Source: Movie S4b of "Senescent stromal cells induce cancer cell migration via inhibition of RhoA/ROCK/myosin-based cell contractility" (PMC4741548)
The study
The authors collect serum-free conditioned medium from human fibroblasts made senescent with bleomycin (Sen CM), apply it to T47D human breast cancer cells, and test how the cytoskeleton and its regulators affect cell shape and movement, using small-molecule drugs.

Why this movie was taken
It is part of the drug series on the actomyosin network. A T47D cell is in Sen CM, probably with the Rho inhibitor CT04 (2 µg/ml). By the methods, cells were exposed to the medium condition for 24 h before imaging. Single-panel phase contrast, 10x objective, no fluorescent marker; one frame every 15 min for 36 h, with the clock in hours printed top left. No scale bar is visible.

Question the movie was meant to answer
What do the shape and position of a T47D cell do over 36 h in senescent conditioned medium when this pathway is inhibited?

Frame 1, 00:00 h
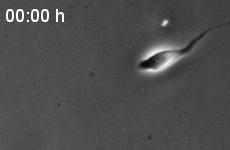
A single T47D cell, a luminal breast cancer cell whose relatives usually grow in cohesive, E-cadherin-joined islands, sits alone here in the secretions of senescent fibroblasts. Such secretions can loosen epithelial contacts and promote elongation and motility. A crawling cell normally pushes its front out by actin polymerisation, grips the substrate through integrin adhesions, and uses myosin II contractility, driven by Rho and ROCK, to pull the body forward and detach the rear. The drug is most likely CT04, a cell-permeable C3 transferase that inactivates RhoA, B and C; Y27632, less likely here, would block ROCK, one step downstream. Either would test whether the cell can still move, and retract its extensions, with contractility weakened.

After about 24 h of prior exposure, the cell is already strongly polarised. Its body is a thick spindle, shown by the bright phase halo, with a blunt, dark end and, opposite, a thin process at least as long as the body, which leaves the field. No broad, flat lamella is visible. The long process would fit poor tail retraction under low Rho activity, as in monocytes given C3 transferase, which trail exceedingly long rears on flat surfaces [PMC4848558]. It could equally be a growing protrusion or part of the response to the medium itself. One frame cannot show which end leads.

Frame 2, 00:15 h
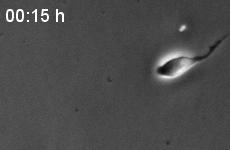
The cell has remodelled slightly but not travelled. Its apparent displacement is shared by the attached debris, so the whole field shifted, and against those specks the blunt end stays essentially in place.

What changes is the other side of the body. The thick part draws in toward the blunt end, leaving a shorter, rounder spindle, and the point where it narrows into the process moves back with it. The process keeps roughly the same path farther out but is now more kinked near the body, with a small dark swelling along it. Cytoplasm or cortex was probably redistributed between body and process while distal adhesions held the process in place; the swelling could be a local protrusion or material moving along the shaft.

Some shape change therefore persists, though this small rounding could reflect residual contractility or simply local loss of adhesion, so it does not test Rho inhibition. Neither end has yet shown itself to be the leading one.

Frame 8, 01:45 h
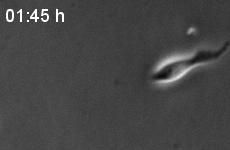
The cell is now elongating from both sides, and its blunt end makes the first real advance. Measured against the debris, that end moves steadily away from the process by about a third of a body length and tapers to a point. The body's bulk moves with it, so this is more than a tip stretching.

At the opposite shoulder, a small bump beside the process base appears by about 00:45, grows, and from 01:30 merges with the process into a thick, low-halo segment. This segment is probably flatter, better-attached cytoplasm, fed by local actin-driven protrusion, perhaps Rac and Arp2/3, or by cytoplasm flowing in from the body. The outer process bends, and seems to thin or shorten before reaching the field edge thickly again, so it is not a fixed cable.

Protrusion and some body displacement therefore persist under the presumed drug. Active extension at both sides could mean unsettled polarity, although the process has not been drawn in behind the body. Without an untreated comparison, neither can be assigned to Rho loss.

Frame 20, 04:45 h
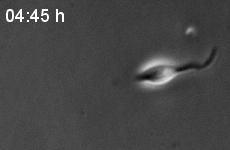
The cell has settled on a direction: the formerly blunt end leads, and the long process now behaves as a tail. Until about 03:15 the leading end pushes out a narrow dark protrusion. The body then catches up, becoming shorter and rounder, and against the attached debris it has moved forward by roughly a third of its length. This looks like actin-driven extension, new adhesion, then transfer of the cell body.

The tail's free end comes into the field and draws inward until about 03:45, so some rear release and retraction persist. It then nearly holds its place while the advancing body lengthens the tail again. The thick segment near its base disappears, leaving a thinner shaft, so its earlier expansion did not establish a competing front; its cytoplasm probably flowed back into the body.

The shaft's persistent bend suggests adhesions along its length rather than a taut cable. Slow, incomplete tail retraction fits weakened Rho–myosin contractility, but strong adhesion would look similar.

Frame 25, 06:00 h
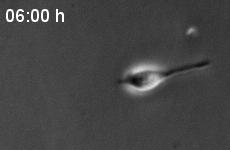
The cell completes a full crawling step, and this time the tail is carried along. Until about 05:15 the front extends a narrow process while the body hardly moves. The front then holds and thickens as the body moves into it, mostly between 05:15 and 05:45, leaving a rounder body almost half a length farther forward. By 06:00 a thin new process points the same way, although an attached speck there may exaggerate its reach.

As the body advances, the tail's hooked end swings sideways and inward until the shaft is straight. The bend was probably held by adhesions that have now given way, with the shaft pulled taut between the body and its remaining grip. Its length along the path changes little, so this is mainly straightening and drag, not strong shortening.

Traction from the front could do this passively; residual myosin may help. Low contractility thus remains possible, but rear adhesions can clearly still release.

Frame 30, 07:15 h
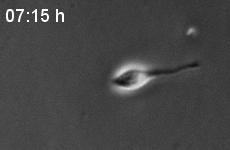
The cell takes another, smoother step, and now front, body and tail advance together. Until about 06:30 the body moves up into the thin front process. The far end of that process sits on the attached speck, so its fixed position alone does not prove cell grip. The dark bridge between speck and body does thicken as the body arrives, however, which fits a short, real protrusion being filled with cytoplasm. From 06:45 the tapered front itself moves on, and by 07:15 the body is roughly a third of its length farther forward, against stationary debris.

The tail's free end stays put until about 06:15, then follows over nearly the same distance, so the rear keeps detaching, though the tail hardly shortens. Front extension and rear release are therefore roughly matched, without the tail being absorbed.

From 06:45 the shaft becomes gently wavy near the body, so it is not simply a straight, taut tow line. Uneven adhesions could bend it, or rear recoil and some residual contraction could slacken it. A persistent tail fits weak Rho-driven contractility, but a stiff process or balanced adhesion turnover would look similar.

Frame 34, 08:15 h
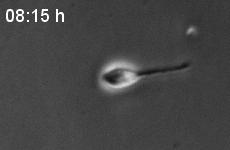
The cell shifts from step-like crawling to a continuous glide, with front, body and tail moving together. Against the stationary debris, the front and the tail's free end each advance by about a quarter of a body length, in similar increments every 15 minutes. Rear adhesions are therefore probably releasing about as fast as new grip forms ahead, in small continual turnover rather than abrupt detachment.

No long process precedes this advance. Instead the front shortens and blunts, and by 08:15 the halo closes around it, suggesting a thicker, less flattened leading end. Actin may be extending the front in small increments beneath the body, though this magnification cannot resolve a thin lamella.

The tail keeps nearly the same length. Its waviness persists near the base until 08:00, then it straightens, so the slack was temporary. The tail trails without stopping the cell: incomplete absorption fits weak Rho contractility, but movement clearly does not depend on shortening it.

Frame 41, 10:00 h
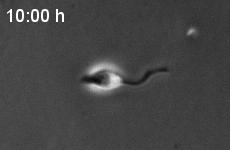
The cell keeps moving the same way but returns to protrusive crawling, while its tail is drawn in faster than the body advances. The front stays blunt until about 08:45. A narrow process then emerges from 09:00, extends by 09:30 and thickens by 10:00 as the body follows, probably through actin extension, new adhesion and cytoplasm filling the process. The body gains nearly half its length against the stationary debris.

The tail's free end advances farther, over half a body length, so the gap between it and the tail base closes. Yet the shaft loses little length along its path and folds into an S-shaped bend instead. A slack shaft cannot easily tow its end, which weakens purely passive dragging by the body. Local contraction, elastic recoil or traction within the tail itself is more likely. The bend hardly moves while the shaft slides through it, perhaps held by a local adhesion.

Rear release is therefore effective; what remains incomplete is absorption of the tail. Some contractility may persist, but the movie cannot tell whether the drug causes this.

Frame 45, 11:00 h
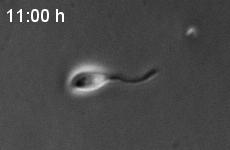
The cell finishes another protrusion-and-follow cycle, turning its narrow front process into the blunt end of an advancing body. From 10:15 the process shortens and broadens as cytoplasm fills it, and by 11:00 the halo closes around the front. The body moves steadily forward by about a third of its length against the stationary debris. The blunt front seen around 08:15 has therefore returned, so it is probably a recurring phase of movement between narrow protrusions rather than a change in migration mode.

The tail's free end stays nearly put until about 10:15, then follows over about three-quarters of the body's distance, fastest around 10:30–10:45. This lag suggests that rear grip briefly resists and then yields. The S-bend relaxes into a shallow curve while shaft length changes little: forward pull is probably taking up the slack left by the earlier recoil. The inner bend stays nearly fixed as the shaft slides past, supporting local adhesion there, although substrate drag could look similar. Passive towing could explain this interval, so it reveals little about residual Rho activity.

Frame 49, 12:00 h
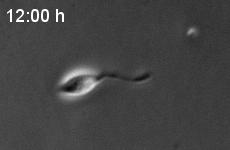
The cell starts another protrusive phase and begins to steer slightly. Its blunt front sharpens from about 11:15, and by 11:45 the halo opens around a dark, tapered tip, suggesting a thinner, better-attached leading edge. The body follows without pausing, gaining a quarter to a third of its length against the stationary debris. This return to a pointed front supports alternating phases within one migration mode. The body axis also tilts away from the tail's line, probably because actin extension and new adhesion are biased to one side of the front.

The rear lags again: the tail's free end creeps until 11:45, then moves more clearly, covering about three-quarters of the body's distance. The tail lengthens slightly and curves more sharply where it joins the turning body, while its outer bend stays nearly fixed, again consistent with local grip. Delayed release could reflect weakened Rho contractility or simply firm rear adhesion; neither prevents advance or turning.

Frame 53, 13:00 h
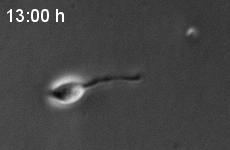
The cell keeps crawling along its new, slightly turned course, and its rear grip now yields. Against the stationary debris, the body advances by about a third of its length, off the tail's earlier line. The previous tilt therefore became a real change of path rather than a brief swing. The back of the body moves slightly farther than the front, leaving a shorter, rounder spindle. Local cortical contraction could do this, as could relaxation after lost adhesion.

The tail's free end barely moves until about 12:30, while its S-bend flattens. It then follows faster, almost matching the body's advance by 13:00. The outer bend, nearly fixed before, swings sideways into a shallow arc, so its presumed adhesion has probably released. Shaft length changes little: slack is taken up first, then the end is pulled free. Towing by the advancing body explains this without tail contraction.

The dark tip of the front re-emerges through the halo by 13:00, suggesting renewed actin-driven extension. Delayed rear release again fits low Rho activity, but strong adhesion fits equally well.

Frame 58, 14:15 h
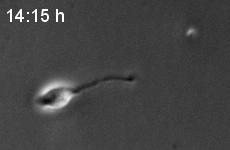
The cell keeps crawling and turns farther to the same side, but its tail now lags and stretches. The body advances by about a third of its length against the stationary debris, while the tail's free end covers roughly half that distance, mostly after 13:30. The tail lengthens by perhaps a tenth and looks thinner, so stretch or cytoplasm draining into the body outpaces rear release.

From 13:30 the shaft runs nearly straight from the body to a corner partway along it, sharpest around 13:45–14:00. That corner probably marks a local adhesion deflecting tension as the body changes course. By 14:15 it softens into an arc, as expected if grip there loosens.

The dark tip noted at 13:00 was short-lived: the halo closes around the front by 13:30, and a tip reopens only by 14:15, aligned with the new course. Steering is therefore probably renewed by biased actin extension. The lagging rear fits weak Rho–myosin contractility, but also strong adhesion.

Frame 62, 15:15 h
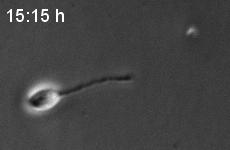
The cell keeps moving forward while its rear stays anchored, so the tail is now being paid out rather than carried along. Against the stationary debris, the front advances by about a quarter of a body length and the back of the body by more, leaving a shorter, rounder cell. The tail's free end only creeps forward, mostly between 14:30 and 15:00, and the shaft lengthens by roughly a sixth. This exceeds what straightening alone could give and comes without obvious thinning, so material probably passes from the body into the tail, although elastic stretch may contribute.

The former corner flattens further into a shallow arc, supporting loosened grip there while the tip still holds. Turning has paused: the body keeps nearly the same tilt. A dark front tip still shows at 14:45, but the halo closes around it by 15:15, repeating the blunt phase.

Poor rear release fits weak Rho-driven contractility, but the shortening body suggests some cortical tension or local detachment, and firm adhesion at the tail tip remains an equal explanation.

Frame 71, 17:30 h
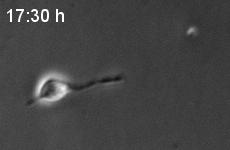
The cell stops crawling forward and draws back toward its tail, the first clear retreat since its direction settled. Until about 16:30 the front still extends and tapers slightly along a steeper course. The body then reverses, moving back by nearly half its length by 17:30 and rounding up. It leaves a thin, knob-ended process ahead. The process tip barely advances before retreating itself, so this is probably an adherent front remnant rather than a new protrusion.

The tail's free end moves inward too, mainly between 16:30 and 17:00, so body and tail tip converge. The shaft bends at its base and shortens by roughly a third from its 16:30 length. Its outer part thickens, as expected if cytoplasm is compacted rather than merely folded.

Towing cannot explain this: probably front grip weakened while tension in the still-adherent tail pulled the body back. That tension could come from residual myosin contraction or elastic recoil, so tail shortening is possible here, which weakens the case for strongly impaired contractility. Lasting polarity reversal is not yet shown.

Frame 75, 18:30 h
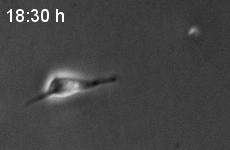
The cell keeps drawing back toward its old tail while its former front stays anchored, giving it a more symmetric, two-ended shape. Against the stationary debris, the body retreats by roughly a quarter to a third of its length. The front tip holds and may extend slightly as its knob gives way to a fine taper. The front process therefore roughly doubles in length, mainly because the body leaves it behind. This refines the 17:30 note: grip probably failed beneath the body rather than at the front tip.

The tail's free end again moves inward, and the exposed shaft loses about a third of its length. By 18:15–18:30 its base broadens and the halo separating it from the body opens, so the tail is probably being partly absorbed into a flatter, longer body.

Body and tail tip converge without new folding, strengthening the case for active shortening, perhaps by residual myosin, though elastic recoil remains possible. Because the old tail retracts rather than protrudes, polarity looks unsettled, not reversed.

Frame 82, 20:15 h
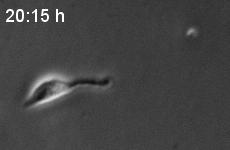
The cell resumes forward movement, using its anchored front process as a track, so the retreat was a temporary lapse rather than a polarity reversal. The tail's free end finishes drawing inward by about 19:00, while the body barely moves. The body then advances by roughly a third of its length by 20:15. The front tip stays almost fixed against the stationary debris, so its process shortens and broadens into a taper as cytoplasm fills it. This fits surviving front adhesions regaining the advantage over rear tension, probably through renewed traction, without new extension.

The tail end holds after 19:00, so the advancing body pays the shaft out again. The widened tail base becomes a distinct, thick shaft and the halo closes behind the body; the partial absorption suggested at 18:30 was therefore reversed. The shaft stays slightly wavy with a knobbed end, arguing against a tightly stretched cable. Rear tension may have been spent by the retraction, whether myosin-driven or elastic, so drug action remains unresolved.

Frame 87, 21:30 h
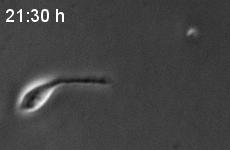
The cell moves its body into the front while its tail tip stays anchored, so the forward movement regained at 20:15 continues and the rear is stretched out again. Against the stationary debris, the body's bulk shifts by about a third of its length, whereas the front edge gains only a little. The pointed tip fills and its halo closes by about 20:45–21:00, the blunt phase seen before. The body also swings to a steeper angle from the tail, probably because front adhesions pull off the tail's axis.

The tail lengthens by roughly a third and loses its waviness by 21:30. That is more than straightening could give, and the body shrinks as the halo opens along its junction with the shaft, so body cytoplasm is probably being drawn into the tail. The tail's end-knob gives way to a faint taper only at 21:30, suggesting that tension is rebuilding on a held tip. Poor rear release fits weak Rho contractility or firm adhesion, and this interval cannot separate them.

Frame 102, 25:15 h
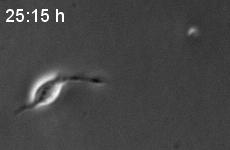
The cell reaches forward until about 23:30, then lets go beneath its body and draws back toward the tail, repeating the lapse seen at 17:30–18:30. First the front gains about a quarter of a body length against the stationary debris, tapering as the body elongates and a dark tip opens through the halo, probably by actin extension and new adhesion.

From 24:00 the body reverses by about half its length and rounds up. The front tip stays almost fixed, slipping back only slightly, so the thin front process is mainly an adherent remnant exposed by the departing body. The exposed tail shortens by roughly a quarter without new folding. The kinked, thick segment at its base disappears into the body by 24:30, suggesting absorption, while the tail tip also creeps inward.

Because body and tail tip converge, towing cannot explain this. Tension stored while the tail was paid out probably overcame body adhesion, through residual myosin or elastic recoil. Its recurrence suggests a stretch-and-slip cycle, but does not reveal whether Rho is inhibited.

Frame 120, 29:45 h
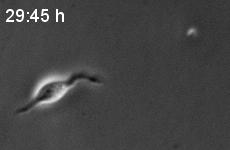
The cell has stalled between two anchored ends, so the forward recovery that followed the first lapse has not come this time. Against the stationary debris, the front and tail tips stay almost fixed. Only the body moves, drifting toward the tail by roughly a fifth of its length, mainly between 26:00 and 27:30, and swinging to a shallower angle nearer the line between its anchors. The front process darkens and thickens by 27:30, so cytoplasm probably enters it, but its tip does not extend.

The tail shortens only modestly; it thickens and, from 27:30, bows into an arch. A bent, thickened shaft between body and held tip suggests slack or compression rather than high tension, so rear pull was probably largely spent early. The body may then have stayed put because its grip was renewed or opposing forces balanced.

This weakens the idea of a regular stretch-and-slip cycle. Ineffective retraction fits low Rho–myosin contractility, but stable adhesion at both ends, or simply too little new protrusion, would also explain the stall.

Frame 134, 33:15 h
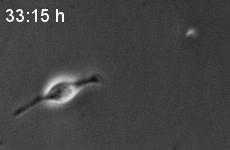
The cell draws its body further toward the old tail while both ends keep their grip, so the stall at 29:45 was a pause rather than a lasting balance. Against the stationary debris, the body shifts by about a quarter of its length, mostly by 31:00–31:30, then stays put and ends slightly shorter and rounder.

The old front process lengthens by roughly half, mainly because the body leaves its anchored tip behind. It is kinked at 31:00 but straight and thicker by 31:30, probably through cytoplasm entering it, with renewed tension and perhaps slight tip extension.

The tail's arch flattens and its shaft loses about a third of its length, while its tip moves inward only slightly. Straightening alone would spread its ends apart, so the base was probably absorbed into the body, by residual myosin contraction or cortical tension. The small knob at its tip by 33:15 could be compacted cytoplasm. Slow shortening remains possible, but neither end has become a clear new front, and drug action stays unresolved.

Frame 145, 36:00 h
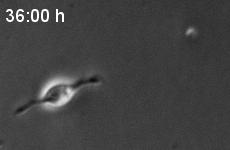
The cell stays held between its two anchored ends, but its body edges back toward the old front, so the drift toward the tail has ended in a small reversal. Against the stationary debris, the body shifts by roughly a tenth of its length, mainly by about 35:00, then nearly stops. Both tips almost hold their place.

The front process loses about a fifth of its length and bends near its base from about 34:15. The advancing body probably takes up its shaft while tension in it falls, as at 20:15 but far more weakly. The tail lengthens slightly and becomes wavy, so it is not simply stretched taut.

With no new tip extension, this is repositioning between existing adhesions rather than renewed crawling. The cell therefore ends intact and spindle-shaped, having migrated early and then stalled. Weak Rho–myosin force could leave neither end released, but stable adhesion or reduced protrusion fits equally well. The study's companion cell in the same medium without drug also keeps a long tail with a nearly fixed tip, so a held tail by itself does not reveal the drug's action.

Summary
This lone T47D cell crawls by extending a narrow front, gripping the substrate, moving its body into the front and releasing a long tail. Actin polymerisation probably drives extension, and integrin adhesions probably provide grip; neither is labelled.

The cell starts as a polarised spindle and, after extending on both sides until 01:45, commits to its formerly blunt end. From then until about 16:30 it travels persistently. Tapered, protrusive phases alternate with blunt ones (08:15, 11:00), and the rear often lags before yielding, as at 12:00–13:00.

From 14:15 the tail tip barely creeps while the shaft lengthens. At 16:30 the body begins to slip back toward the tail, and it retreats until 18:30; the front tip slips a little and then holds. The body recovers by 21:30 and the front reaches on until 23:30, but the body slips again from 24:00 to 25:15. Afterwards it shifts only modestly between two held ends. It finishes intact, with a process on each side and no division seen, about three body lengths from its start, measured against debris.

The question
The movie answers the descriptive question clearly, for one cell: it stays spindle-shaped, migrates in one direction, then stalls. Comparing 00:00, 07:15 and 13:00 shows most of the travel; 20:15 and 36:00 show little further net movement and the change from a one-tailed to a two-ended shape.

It answers the drug question only in part. The supplement's order makes CT04 very likely. If Rho was inhibited, movement and elongation did not require its full activity. The long tail and stalled ends fit weak contractility: C3-treated monocytes trail very long rears [PMC4848558], and MDA-MB-231 breast cancer cells lose tail retraction when ROCK is blocked [PMC7380942]. However, tail shortening at 17:30, 18:30 and 25:15 suggests residual myosin force or elastic recoil.

The companion movies, one typical cell each, sharpen this. The untreated cell in senescent medium also crawls and keeps a long tail, so a tail is not specific to the drug; that cell spreads a broader, changing body. In fresh medium the cell stays round and nearly still, whereas with CT04 in fresh medium it is elongated and travels. Rho inhibition may therefore permit elongation and travel by itself. Cells given Y27632 or blebbistatin hold several long processes, unlike the single unbranched tail that persists here while the cell migrates. One cell per condition cannot establish any of these differences.

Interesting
1. The tail persists while its tip follows the body (07:15–13:00), so rear release and tail absorption look separable. Microtubules may stiffen the shaft: in detached breast cancer cells, ROCK inhibition increases microtubule-based protrusions [PMC4467435]. The behaviour is clear; the cause is a guess. The study has a nocodazole movie in senescent medium; adding low-dose nocodazole with CT04 and labelled tubulin would test it. CT04 should also limit the RhoA activation that microtubule loss causes through GEF-H1 [PMC7399486].

2. The body twice slips back while the front tip stays nearly anchored (16:30–18:30, 24:00–25:15), so grip beneath the body may fail under tail tension. I am fairly confident of the slip, less so of the force. Combine traction force microscopy with labelled paxillin and laser-cut the tail: prompt body rebound forward would show tension, and acute blebbistatin would test myosin's share.

3. Migration gives way to a two-anchored stall after about 25 h. Front–rear polarity may weaken as medium factors or drug activity decline, or adhesions may mature. The stall is clear, the cause unknown. The CT04 cell in fresh medium is still travelling late in its 36 h, so long exposure alone need not stop a cell. Refresh the medium and drug separately, and follow many cells with Rac and Rho biosensors.

